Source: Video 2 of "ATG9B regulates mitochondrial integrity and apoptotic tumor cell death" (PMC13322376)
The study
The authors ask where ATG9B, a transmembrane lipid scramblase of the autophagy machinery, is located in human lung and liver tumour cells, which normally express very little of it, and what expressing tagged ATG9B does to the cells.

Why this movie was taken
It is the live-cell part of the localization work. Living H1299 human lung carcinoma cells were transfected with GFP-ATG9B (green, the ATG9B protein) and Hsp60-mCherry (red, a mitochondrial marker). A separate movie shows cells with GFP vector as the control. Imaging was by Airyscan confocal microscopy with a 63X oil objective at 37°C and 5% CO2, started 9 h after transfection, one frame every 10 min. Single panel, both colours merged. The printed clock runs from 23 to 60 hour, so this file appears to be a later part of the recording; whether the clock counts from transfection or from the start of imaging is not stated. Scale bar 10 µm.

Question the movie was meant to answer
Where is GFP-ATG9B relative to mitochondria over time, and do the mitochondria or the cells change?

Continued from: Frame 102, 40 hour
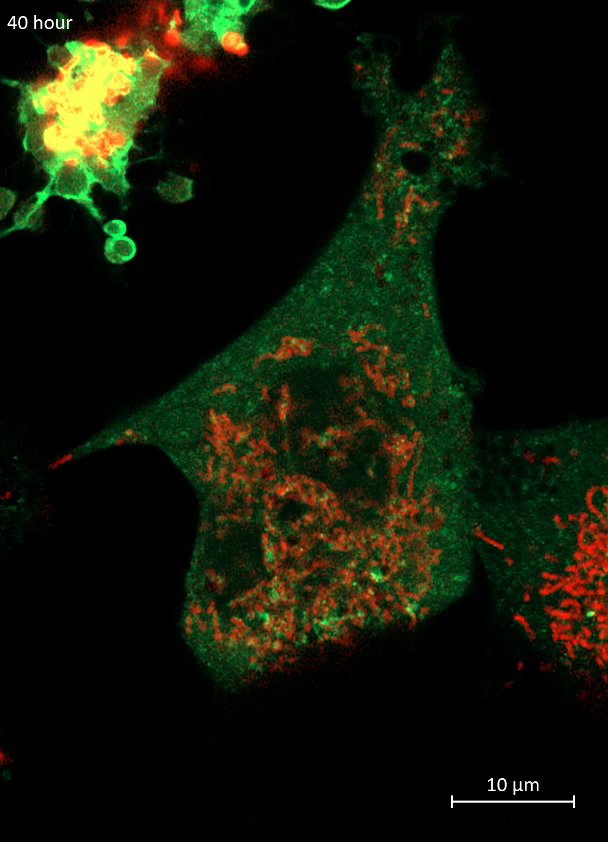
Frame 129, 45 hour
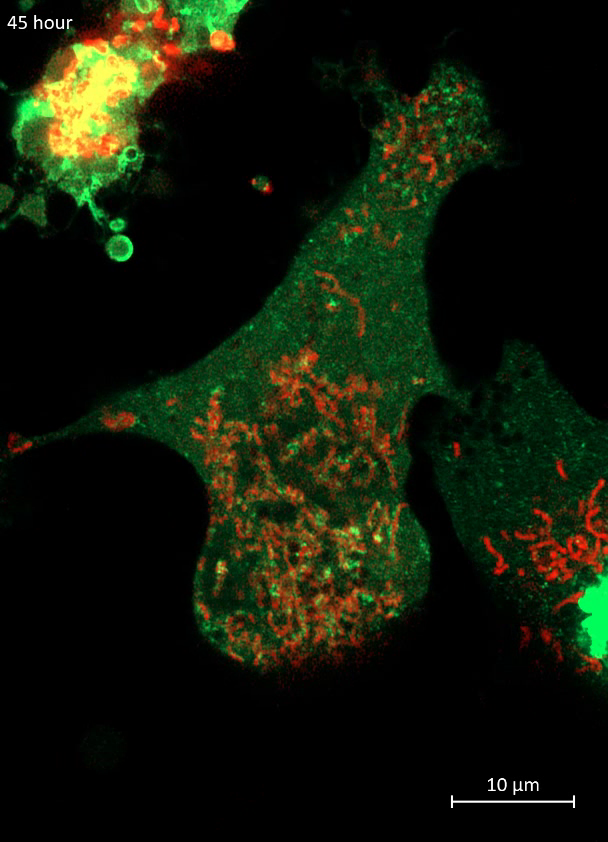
The central cell survives, and by 45 hours its ATG9B overlaps mitochondria more than it did ten hours earlier. The rise is gradual, not a sudden transfer. Bright perinuclear clusters persist to about 44 hours, then break up within roughly 40 minutes into scattered puncta, many touching or overlapping tubules. In HEK293A cells ATG9B leaves the Golgi on starvation (PMC10936676), so falling nutrients could contribute; so could a focus shift, because the lower nuclear outline blurs at the same time. Diffuse ATG9B is about double its starting level, which by itself would make weak association easier to see. One isolated tubule over the upper dark nuclear area carries ATG9B throughout, where crowding explains little. Wholesale recruitment is still absent. Mitochondria re-enter the side process late, probably on microtubules, and the dark hole at the upper end is gone soon after 41 hours.

The vacuolated low expresser slowly loses contact as a gap opens, then nearly rejoins through a thin corner. Its mitochondria remain a mix of rods and curved tubules. Within the last hour an intense ATG9B mass without visible Hsp60 appears beside them; such a sudden arrival suggests another cell or debris rather than new synthesis.

The dying cell's spikes shorten around a persistent core. A small body carrying ATG9B and Hsp60 separates from it early, probably an apoptotic fragment, and stays stranded between cells.

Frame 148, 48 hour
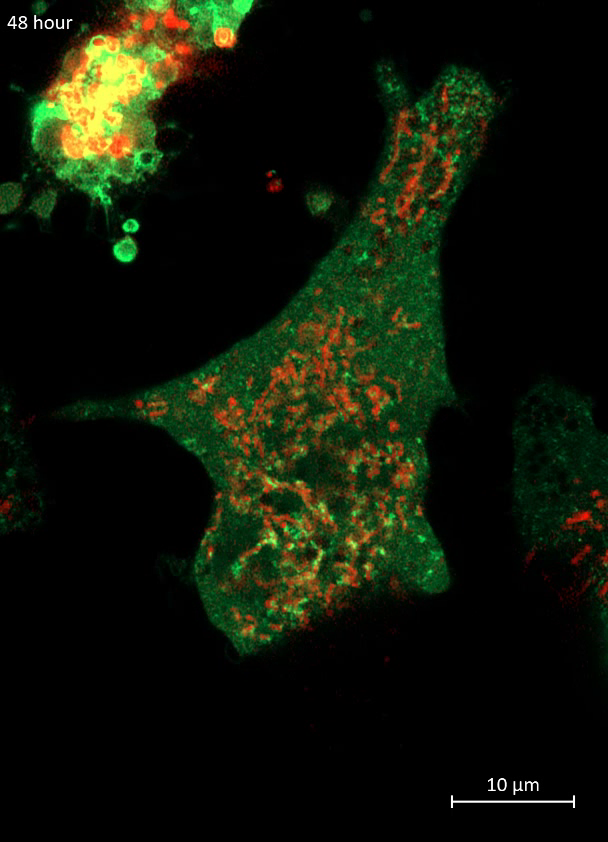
In the central cell, ATG9B now lines more mitochondria, no longer only the isolated tubule over the upper dark nuclear area, where it has been visible for hours. From about 47 hours, puncta around the lower dark nuclear area give way in places to short strands running along Hsp60 tubules, clearest at 48 hours. ATG9B could be on these mitochondria or on ER or other membrane pressed against them. Crowding remains a caveat, but aligned strands are harder to explain by chance than touching dots. The change is modest and local: upper-process mitochondria, which lengthen into parallel tubules by the end, carry little ATG9B. The cell's diffuse ATG9B also keeps climbing while its spread area shrinks, so more protein in a smaller cell is part of the picture. It stays motile, with dark holes, perhaps macropinosomes, appearing briefly in the upper process.

The vacuolated low expresser keeps long, curved mitochondria until about 48 hours, then quickly pulls away. The ATG9B mass shrinks from view and leaves with it, so it may be attached to or engulfed by that cell.

The dying cell's core persists, with more ring-like Hsp60 outlines, probably swollen mitochondria. Its stranded fragment loses ATG9B signal but keeps Hsp60.

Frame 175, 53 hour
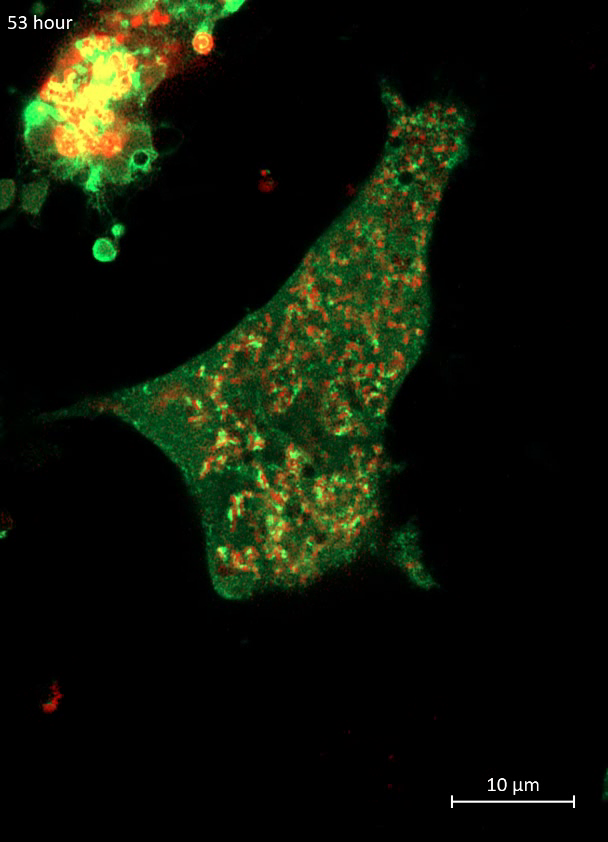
ATG9B's association with mitochondria in the central cell strengthens and spreads. From 49 to 52 hours, ATG9B strands follow a fairly isolated tubule bordering the lower dark nuclear area, where crowding explains little. By 53 hours ATG9B in the lower body is about 1.6 times as bright on mitochondria as just beside them, up from 1.4 at 49 hours. This supports ATG9B on mitochondria or on closely apposed membrane such as ER, and my description of the association as local no longer holds: ATG9B patches also touch or overlap many mitochondria in the upper cell body.

Long curved tubules persist in the upper body into the 53rd hour, then within about 20 minutes most of them give way to short pieces spread through a once sparse region. Fission probably outpaced fusion. The shortening is limited: mitochondria in the lower body, where ATG9B is richest, were already short and change little. So although ATG9B association came first, the place that shortens is not the place with most ATG9B, and stress or ordinary remodelling is an alternative.

The cell remains spread but over a smaller area, although its diffuse ATG9B has stopped rising. Its lower corner narrows to a stalk and appears separated by 53 hours, perhaps still tethered. The vacuolated neighbour leaves view; the dying cell's core persists.

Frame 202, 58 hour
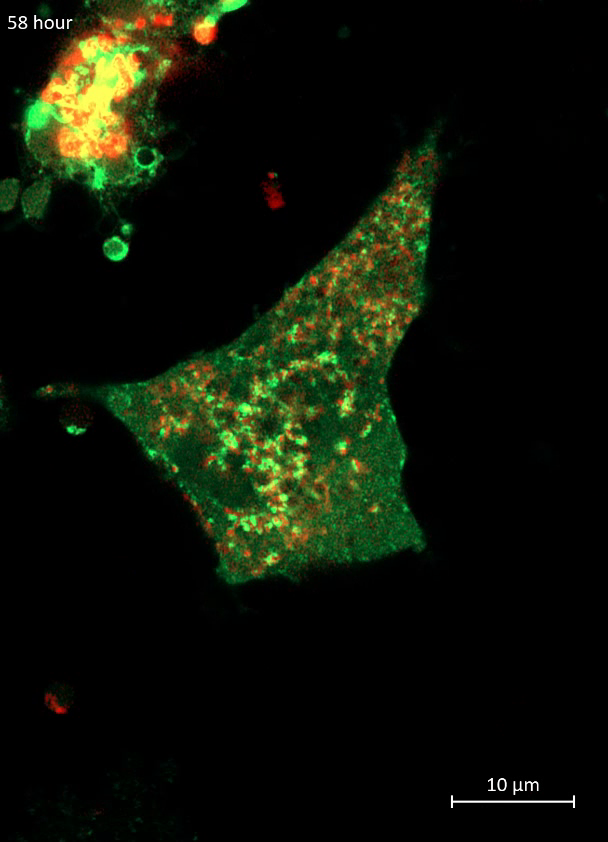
ATG9B is now a regular companion of the central cell's mitochondria around the nucleus, and these mitochondria stay mostly short for five hours. Joined ATG9B-Hsp60 strands appear in the lower body around 55 to 56 hours. By 58 hours they give way to bright, partly ring-like ATG9B patches, gathered between the dark nuclear areas and arching over the upper one. Many overlap Hsp60, but some extend beyond it, so ER or autophagic membrane wrapped around mitochondria remains as plausible as insertion into them. Mitochondria in the upper process still carry less ATG9B, although they are short too, so heavy ATG9B is not needed locally for fragmentation.

The cell is stressed at most, not dying: it keeps its spread form, narrows its forked upper end and, from about 56 hours, pushes out a lower corner nearly free of mitochondria, probably actin-driven. The separated corner piece fades before this lobe reaches its position, so rejoining is unproven. ATG9B puncta also line the cell edge, perhaps vesicles or plasma membrane. The dying cell's core barely changes.

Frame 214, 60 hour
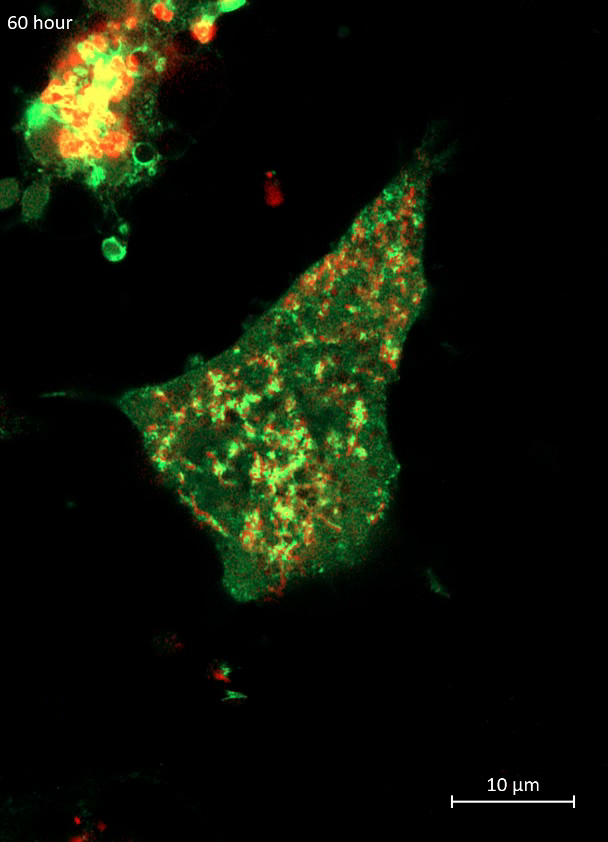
By 60 hours ATG9B remains closely associated with the central cell's mitochondria, about 1.6 times as bright on them as just beside them, the strongest association so far. Most mitochondria stay short. From about 59 hours a longer Hsp60 strand persists beside the cell's lower flank, partly lined by ATG9B, and a tubule reaches the lower edge by the end. Fusion or stretching could produce these, so tubules can still form despite abundant ATG9B, but the population as a whole has not lengthened. Between the dark nuclear areas, ATG9B patches join into branched strands that largely overlap Hsp60, while some edges remain distinct. Insertion into mitochondria or tightly apposed ER or autophagic membrane would both fit.

The cell remains alive but draws in its margins, and its footprint is now about half that at 23 hours (roughly 520 against 1,050 square micrometres). Its side process thins and loses mitochondria, its upper tip leaves fine retraction fibres, and over the last hour its lower corner withdraws, stranding a small ATG9B-bearing remnant. Actomyosin contraction against adhesions probably drives this; death is not evident. Shrinkage need not reflect ATG9B, because a cell expressing GFP alone also contracts in the control movie. The dying neighbour's core barely changes. One survivor shows association over time, but cannot establish that ATG9B caused the mitochondrial changes.

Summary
ATG9B is a lipid scramblase that helps membranes grow, and these tumour cells normally make little of it. The central cell began with low ATG9B, mostly in perinuclear puncta, probably Golgi or endosomal, interleaved with mitochondria that kept remodelling; only a few isolated rods over the nucleus carried it. Its diffuse ATG9B then rose about 2.5-fold by 49 hours and levelled off, while a low-expressing neighbour's stayed flat. The clusters broke up soon after 44 hours. From 47 to 52 hours ATG9B strands followed more tubules, and the association kept strengthening to 60 hours. Long tubules in the upper body shortened at about 53 hours; lower mitochondria were already short. This cell stayed alive, but its footprint fell by half.

Neighbours with more ATG9B fared worse. One carried large ATG9B bodies among tubular mitochondria at 29 to 31 hours, then let go and contracted within about 20 minutes as its mitochondria became globular. It left view by about 33 hours, its fate unknown. Another repeatedly beaded and respread, then collapsed after 36 hours, probably by apoptosis, leaving a core that lasted to 60 hours. A vacuolated low expresser's mitochondria shortened, then recovered soon after 38 hours.

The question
The movie answers partly. In the central cell, ATG9B was about 1.3 times as bright on mitochondria as beside them at 23 hours, 1.2 at 33 to 36, and 1.6 at 60, so association was partial from the start, dipped, then grew. GFP alone in the control movie shows no such enrichment. The lower neighbour shows close association already at 30 hours. ATG9B is never exclusively mitochondrial: the high expresser's lobes at 30 and 36 hours carry it without nearby mitochondria. Light microscopy here cannot separate insertion into mitochondria from tightly apposed ER or autophagic membrane.

Mitochondria and cells do change: shortening, contraction and probable death all occur. Causation is unresolved. Few cells are seen, and in the GFP control movie a cell's footprint also shrinks and others bleb, so long imaging or transfection stress could contribute. The control's main cell does keep tubular mitochondria.

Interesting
1. ATG9B lines the rims and internal strands of mitochondria-free lobes at 30 and 36 hours. It could occupy ER, plasma membrane or folds of either. The pattern is clear; its identity is not. Co-imaging ER and plasma-membrane markers, then correlative electron microscopy, would test this.

2. In the central cell, association rises after ATG9B itself has accumulated and before the upper tubules shorten. A saturated Golgi pool might spill onto mitochondria-associated membrane, or starvation during long imaging might disperse ATG9B, as it does in HEK293A cells (PMC10936676). I am fairly sure of the order, but not of the cause: shortening was clearest where ATG9B was sparser, and the low expresser's was reversible. In the companion ATG9B movie, one cell's association jumps as its mitochondria round up, and another's rises hours before it blebs, so timing varies. Inducible wild-type and scramblase-dead ATG9B, with fresh medium, DRP1 inhibition and LC3 or mt-Keima reporters, would separate these.

3. A stranded fragment of the dying cell carries both signals at 45 hours but mainly Hsp60 at 60. ATG9B may be degraded, or GFP quenched by acid, which mCherry resists better. Confidence is low, since focus could contribute. An acid-resistant ATG9B tag and a lysosomal dye would help, and would reveal any acidic ATG9B pool missed in living cells.

